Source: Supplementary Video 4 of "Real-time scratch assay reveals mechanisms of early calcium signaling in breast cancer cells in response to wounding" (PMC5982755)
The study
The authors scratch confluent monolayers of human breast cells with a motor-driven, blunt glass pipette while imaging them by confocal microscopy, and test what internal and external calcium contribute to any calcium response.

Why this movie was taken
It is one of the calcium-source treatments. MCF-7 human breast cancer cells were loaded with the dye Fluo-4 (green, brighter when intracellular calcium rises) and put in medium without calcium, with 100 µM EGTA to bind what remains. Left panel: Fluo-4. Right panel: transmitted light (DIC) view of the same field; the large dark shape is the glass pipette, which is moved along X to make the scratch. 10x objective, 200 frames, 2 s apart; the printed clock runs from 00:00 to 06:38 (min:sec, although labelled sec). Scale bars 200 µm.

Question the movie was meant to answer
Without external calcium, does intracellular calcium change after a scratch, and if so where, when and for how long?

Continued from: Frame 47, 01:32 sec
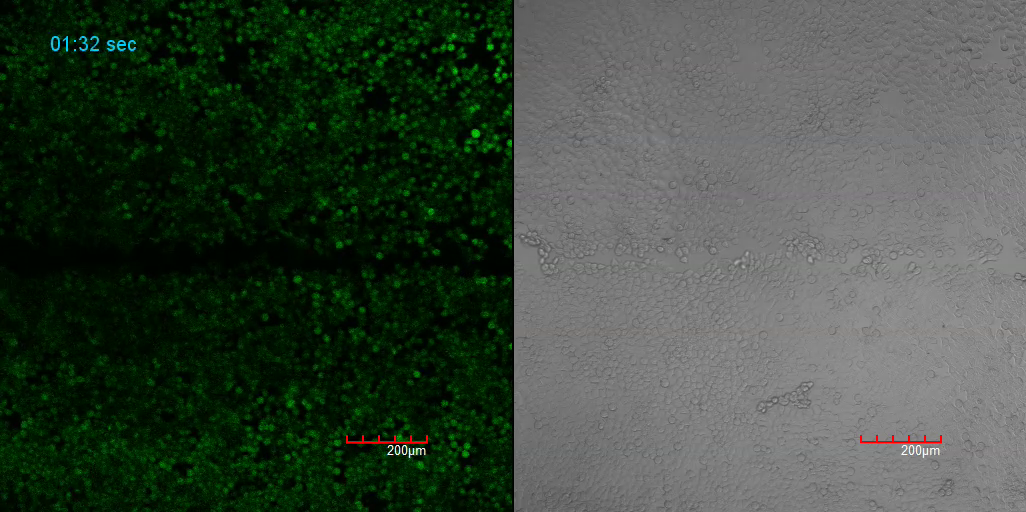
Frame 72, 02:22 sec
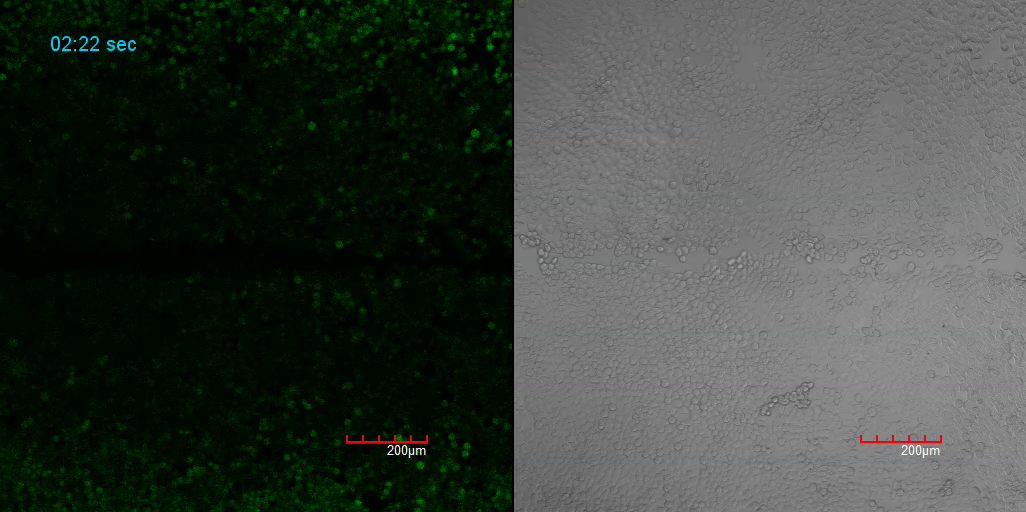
MCF-7 cells across most of the sheet now return toward resting calcium, and recovery follows the same outward order as the response. Fluo-4 fades gradually, with no second wave: the dim zone beside the wound widens from roughly 200 to 400 µm per flank, about 4 µm/s. By 02:22 mainly the most distant cells still glow, with many of the brightest beside the later-injured stretch. Their persistence under the same scanning argues against bleaching as the sole cause.

Cells about 400 µm out, recruited near 00:50, stay above half of their peak for about 65 s, close to the 55–60 s of cells nearer the wound. Each cell's transient therefore lasts about equally long over this range, and distant cells fade later mainly because they started later. SERCA and plasma-membrane pumps probably both clear calcium; what is exported would be bound by EGTA, so stores may refill only partly.

Scattered cells remain bright near the wound, probably injured or more heavily loaded. DIC shows no visible closure, so the calcium signal subsides while the wound stays open.

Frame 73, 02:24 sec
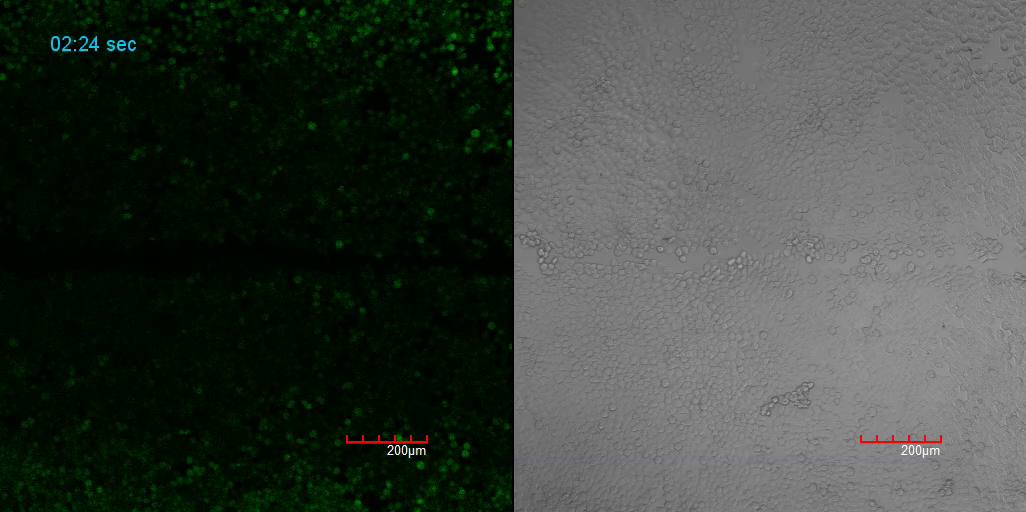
MCF-7 cells show no clear change over these 2 s: Fluo-4 is still lowest beside the wound and highest in the most distant cells, especially beside the later-injured stretch. At about 4 µm/s, the edge of the recovering zone would move only about 8 µm, less than one cell width, so a steady-looking pattern is expected and does not mean recovery has stalled.

The same scattered near-wound cells stay bright from one frame to the next, and no cell clearly flashes on or off. They therefore look persistently elevated or heavily loaded, though so short an interval cannot exclude slow oscillations. Calcium clearance by SERCA and plasma-membrane pumps is probably continuing, too gradually to see here; the rise at the tip, by contrast, was visible within a single frame. The loosened clumps and wound margins hold their positions in DIC, with no sign of closure.

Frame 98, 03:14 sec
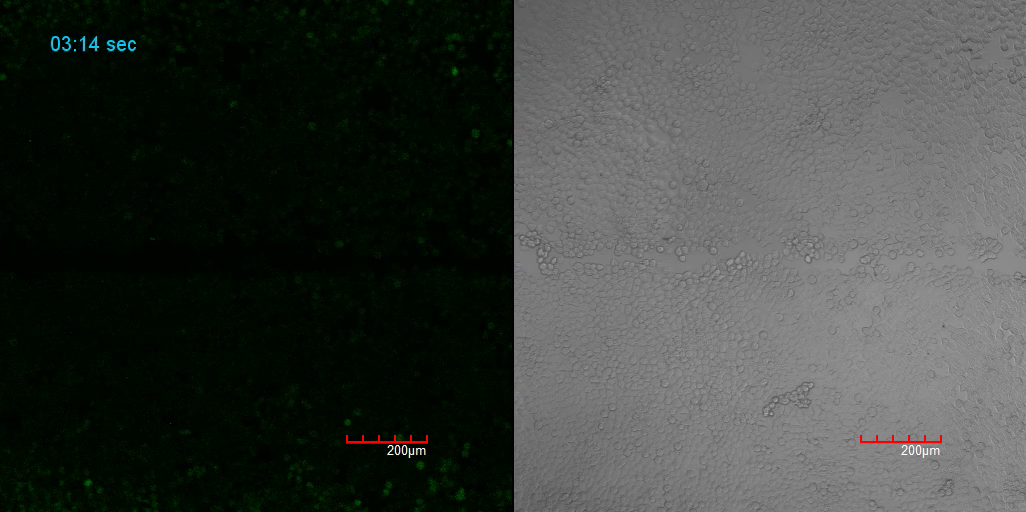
MCF-7 cells in the most distant regions now recover too, so the wave is ending across almost the whole visible sheet. Fluo-4 fades smoothly throughout the interval, and by 03:14 only faint signal and isolated bright cells remain near the field limits. Cells there spent about 75–80 s above half of their peak, some 20 s longer than cells beside the wound, and also rose more slowly and less strongly. A weaker, more drawn-out stimulus far from the injury could explain both.

No sustained plateau or second wave follows, even in the cells lining the wound. In the companion recording with external calcium, many edge cells keep glowing for minutes after the wave has passed. That lasting part therefore appears to need calcium entry, through torn membranes or channels such as store-operated ones, which EGTA denies these cells. SERCA and plasma-membrane pumps then clear what the stores released.

Most scattered bright cells near the wound also fade in place, so delayed recovery or heavier loading fits better than lasting elevation. DIC still shows an open wound, its torn clumps rounding up where they lie.

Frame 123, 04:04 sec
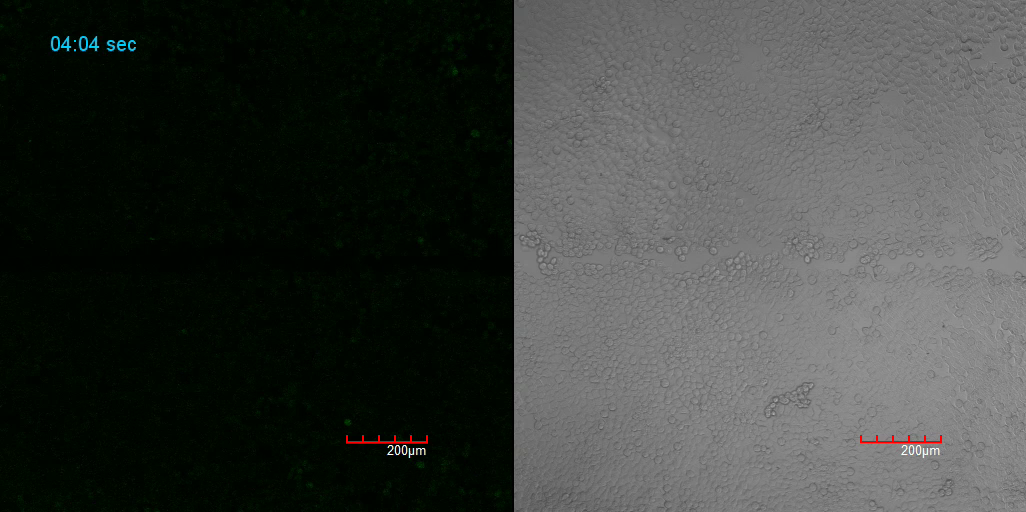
MCF-7 cells complete most of their recovery, bringing Fluo-4 back to a near-dark level much like that before wounding. The last glow, in distant cells, fades gradually and is nearly gone by about 03:50. A typical distant cell comes within a tenth of its resting level about 130 s after it rises, and the slowest take 160 s or more. Only a few isolated cells remain faintly bright at 04:04. Most of these are dimming, but one about 400 µm from the wound rose with the wave, slowly reached its maximum near 02:50 and has lost only about a fifth of it.

No cell clearly re-fires. SERCA and plasma-membrane pumps have probably outpaced any remaining release, while the triggering messenger is diluted or degraded. Darkness does not show that stores have refilled, and slight bleaching may hide a small residual elevation.

DIC shows clumps and margins in place, with no closure and no new gaps between intact cells. EGTA has thus not visibly pulled the sheet apart, although subtler junction loosening remains possible.

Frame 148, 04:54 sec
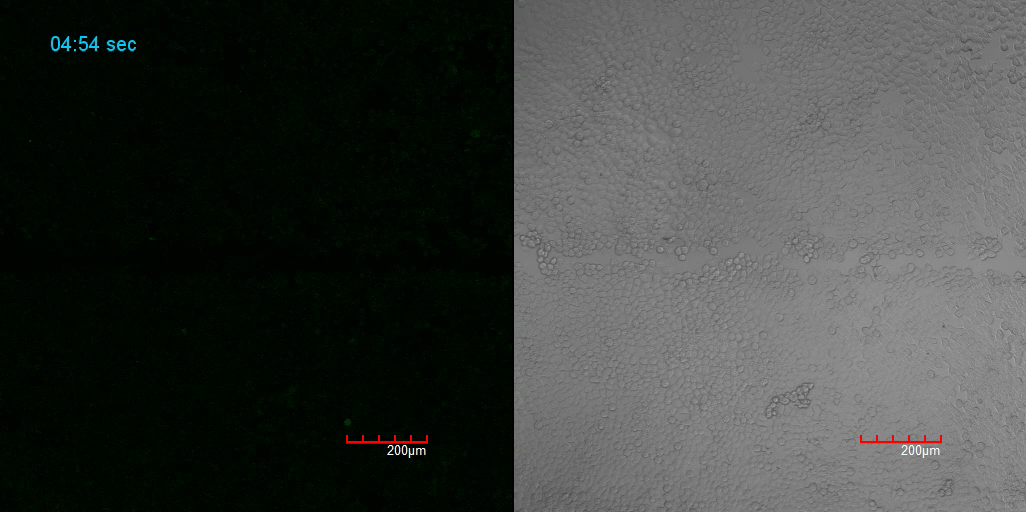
MCF-7 cells have essentially finished the calcium response and now stay near rest. Over these 50 s the faint Fluo-4 glow left in the most distant cells fades to about its level before wounding, with no renewed spread. Pumps apparently hold calcium low, and no messenger strong enough to restart release remains. Without external calcium, wound signalling here therefore lasts minutes, while its driver, the open wound, persists.

One isolated cell, about 400 µm from the wound, keeps nearly all of its signal through this interval while its neighbours fade. It was dark before the scratch and rose with the wave, so it is not simply a stained cell; it may be damaged or unusually slow to clear calcium. Another bright distant cell, on the opposite flank, keeps declining smoothly, without oscillation.

DIC shows margins and clumps in place. Epithelial cells typically migrate only tens of micrometres per hour, so under a minute is too short to judge whether the calcium wave promotes closure.

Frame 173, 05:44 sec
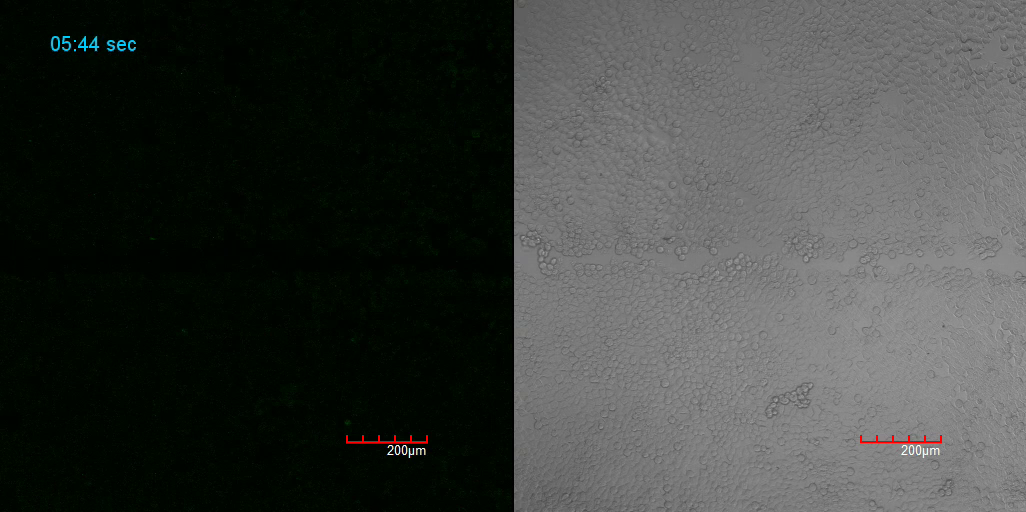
MCF-7 cells stay near resting calcium, with no new wave and no re-firing at the open wound. The remaining faint Fluo-4 haze in distant cells sinks slightly further. Calcium efflux and uptake by pumps probably now balance any leak from stores, although bleaching may contribute to so small a decline. The response therefore looks like a single transient, as expected if EGTA denies the cells a calcium supply for sustained entry or repeated release. Whether the stores could answer a second stimulus is untested here.

The isolated bright cell far from the wound holds its signal through most of the interval, then looks dimmer by 05:44. Its persistence at 04:54 may therefore reflect slow recovery, but dye loss or bleaching could look the same.

DIC shows the margins, clumps and intact sheet in place, so several minutes in EGTA still have not visibly separated attached cells.

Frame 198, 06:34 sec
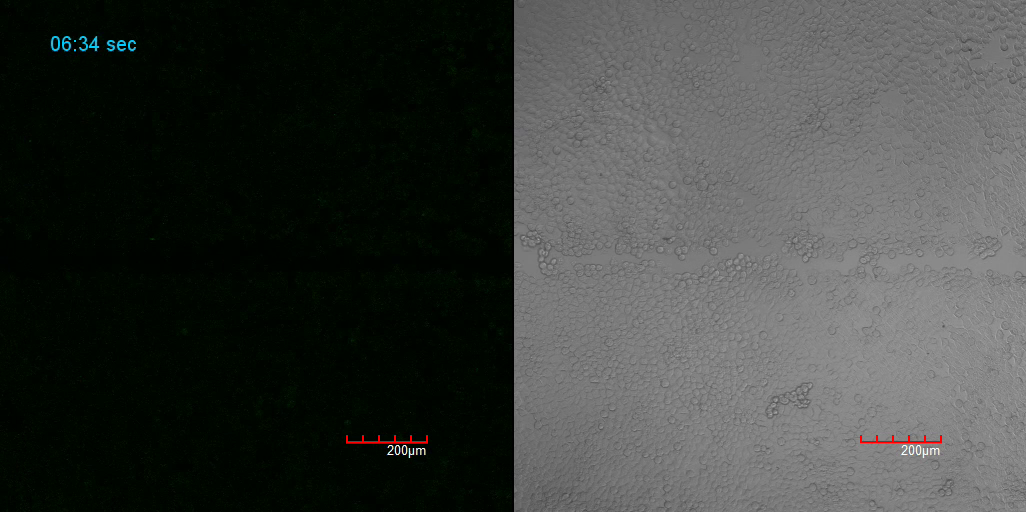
MCF-7 cells remain near resting calcium, and the last conspicuous holdout now nearly joins them. The isolated cell about 400 µm from the wound is still distinct at 06:08, then fades to about a quarter of its maximum by 06:26–06:34. This supports slow recovery, though dye leakage could look the same. Elsewhere Fluo-4 shows only weak flicker near the detection limit, with no wave or clear re-firing.

This sheet thus needs little or no external calcium to signal injury. Calcium rose within seconds at the scratch, spread about 600 µm in just over a minute, and largely returned to rest within about four minutes. Internal stores are the likely source: in the companion recordings, thapsigargin stops the spread, and with EGTA added no flank response appears at all. What EGTA removes is the lasting signal of wound-edge cells, which persists in the recording with external calcium. ATP acting on P2Y2 receptors probably carried the wave, since apyrase or a P2Y2 blocker keeps the response near the edge in their recordings.

DIC shows the wound still open and its margins and clumps in place.

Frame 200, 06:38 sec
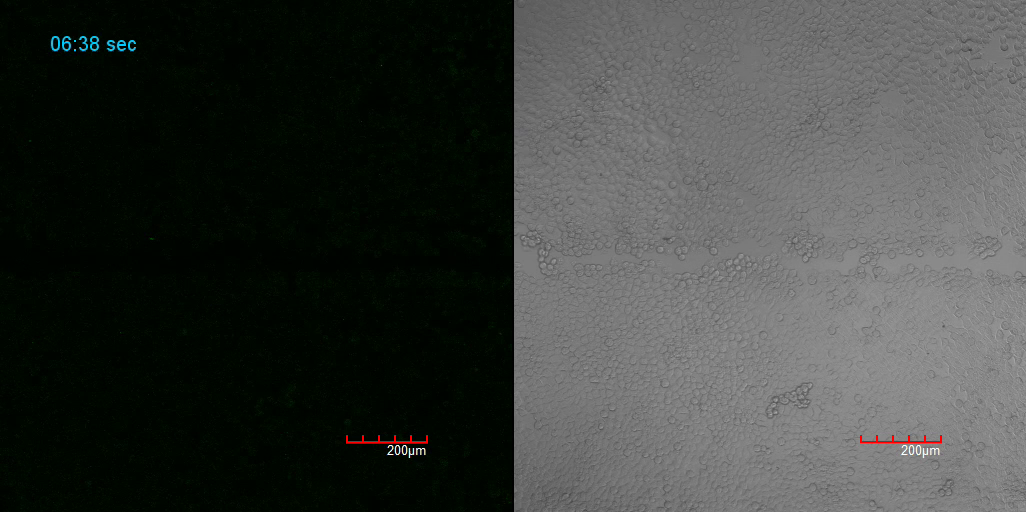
MCF-7 cells show no clear change over these last 4 s. Fluo-4 stays near its detection limit on both sides of the open wound, and the few faint specks differ from frame to frame no more than noise does, so no cell can be said to fire again. Pumps probably continue to balance any leak from the stores.

The cell-free track is still slightly darker than the sheet beside it, so the attached cells keep a weak signal. This suggests they retain some working dye at low calcium, although autofluorescence could contribute. The recording therefore ends with the transient over. It does not show whether the stores have refilled, since nothing here challenges the cells again.

In DIC the margins, stranded clumps and attached sheet hold their positions. The injury itself remains unrepaired, as expected so soon after scratching.

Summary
MCF-7 cells answer injury with a calcium wave that runs on internal stores, since EGTA should leave little outside calcium to enter. The sheet was at rest at 00:00 apart from a small bright cluster. Fluo-4 brightened from 00:04 as the pipette tore cells away, and until the tip left at about 00:32 no cell ahead of it responded early. Beside the wound, intact cells responded later and more slowly. The response reached about 400 µm per flank by 00:42 and the field limits, about 600 µm away, by 01:16–01:24. This slowing spread suggests a diffusing messenger, probably ATP, with some relay possible.

Cells by the oldest wound were dimming by 00:42 and had lost about half their signal by 01:08. Recovery then moved outward, probably as SERCA and plasma-membrane pumps cleared calcium. Most cells were near rest by 04:04, with isolated holdouts until about 06:30. No second wave followed, no lasting signal remained at the wound edge, and the wound stayed open.

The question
Yes: without external calcium, intracellular calcium still rises after the scratch. It rises within seconds at the wound, then in intact cells up to at least 600 µm away. Single cells stay above half of their peak for about 55–60 s near the wound, about 65 s at 400 µm and 75–80 s near the field limits; return to within a tenth of rest takes about 105–130 s. The 00:08, 00:18 and 00:28 frames show the start, those from 00:42 to 01:32 the spread and first recovery, and 03:14 to 06:38 the return to rest.

The movie answers whether, where and when. Companion recordings supply the source: thapsigargin confines the signal to the edge, and thapsigargin with EGTA leaves no flank response. This confirms that the present recording is the one without thapsigargin. With external calcium, many edge cells stay bright to the end, so the stores feed the wave and outside calcium sustains the edge signal.

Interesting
1. The flank wave spreads much like diffusion: doubling the distance took about four times as long beside the oldest wound, and distance grew roughly as time to the power 0.6 overall. Apyrase or a P2Y2 blocker keeps the response near the edge in companion recordings, which favours ATP in the medium over IP3 through junctions. The bright cap on the tip is a separate matter: it looks the same without either calcium source, so much of it is probably crowded dye. Confidence: high for ATP, moderate for diffusion over relay. Test with medium flow, different tip speeds and a second, calcium-insensitive dye.

2. Without external calcium the transients away from the edge last longer than in the calcium-containing recording (about 60 against 40–46 s at half peak, 100–300 µm out), and the wave runs farther. Less calcium-dependent inactivation, slower ATP breakdown in calcium-free medium, or simply different preparations could explain this. Confidence: low to moderate, one recording each. Test with replicates, a ratiometric dye and ATP pulses in both media.

3. Edge cells lose their signal completely here: none keeps more than 15% of its peak after 4 minutes, against about a quarter of edge cells with external calcium. Torn membranes or store-operated channels may carry that entry. Confidence: high for the difference, low for the route. Test with a membrane-damage dye and channel blockers, then restore calcium at different delays.

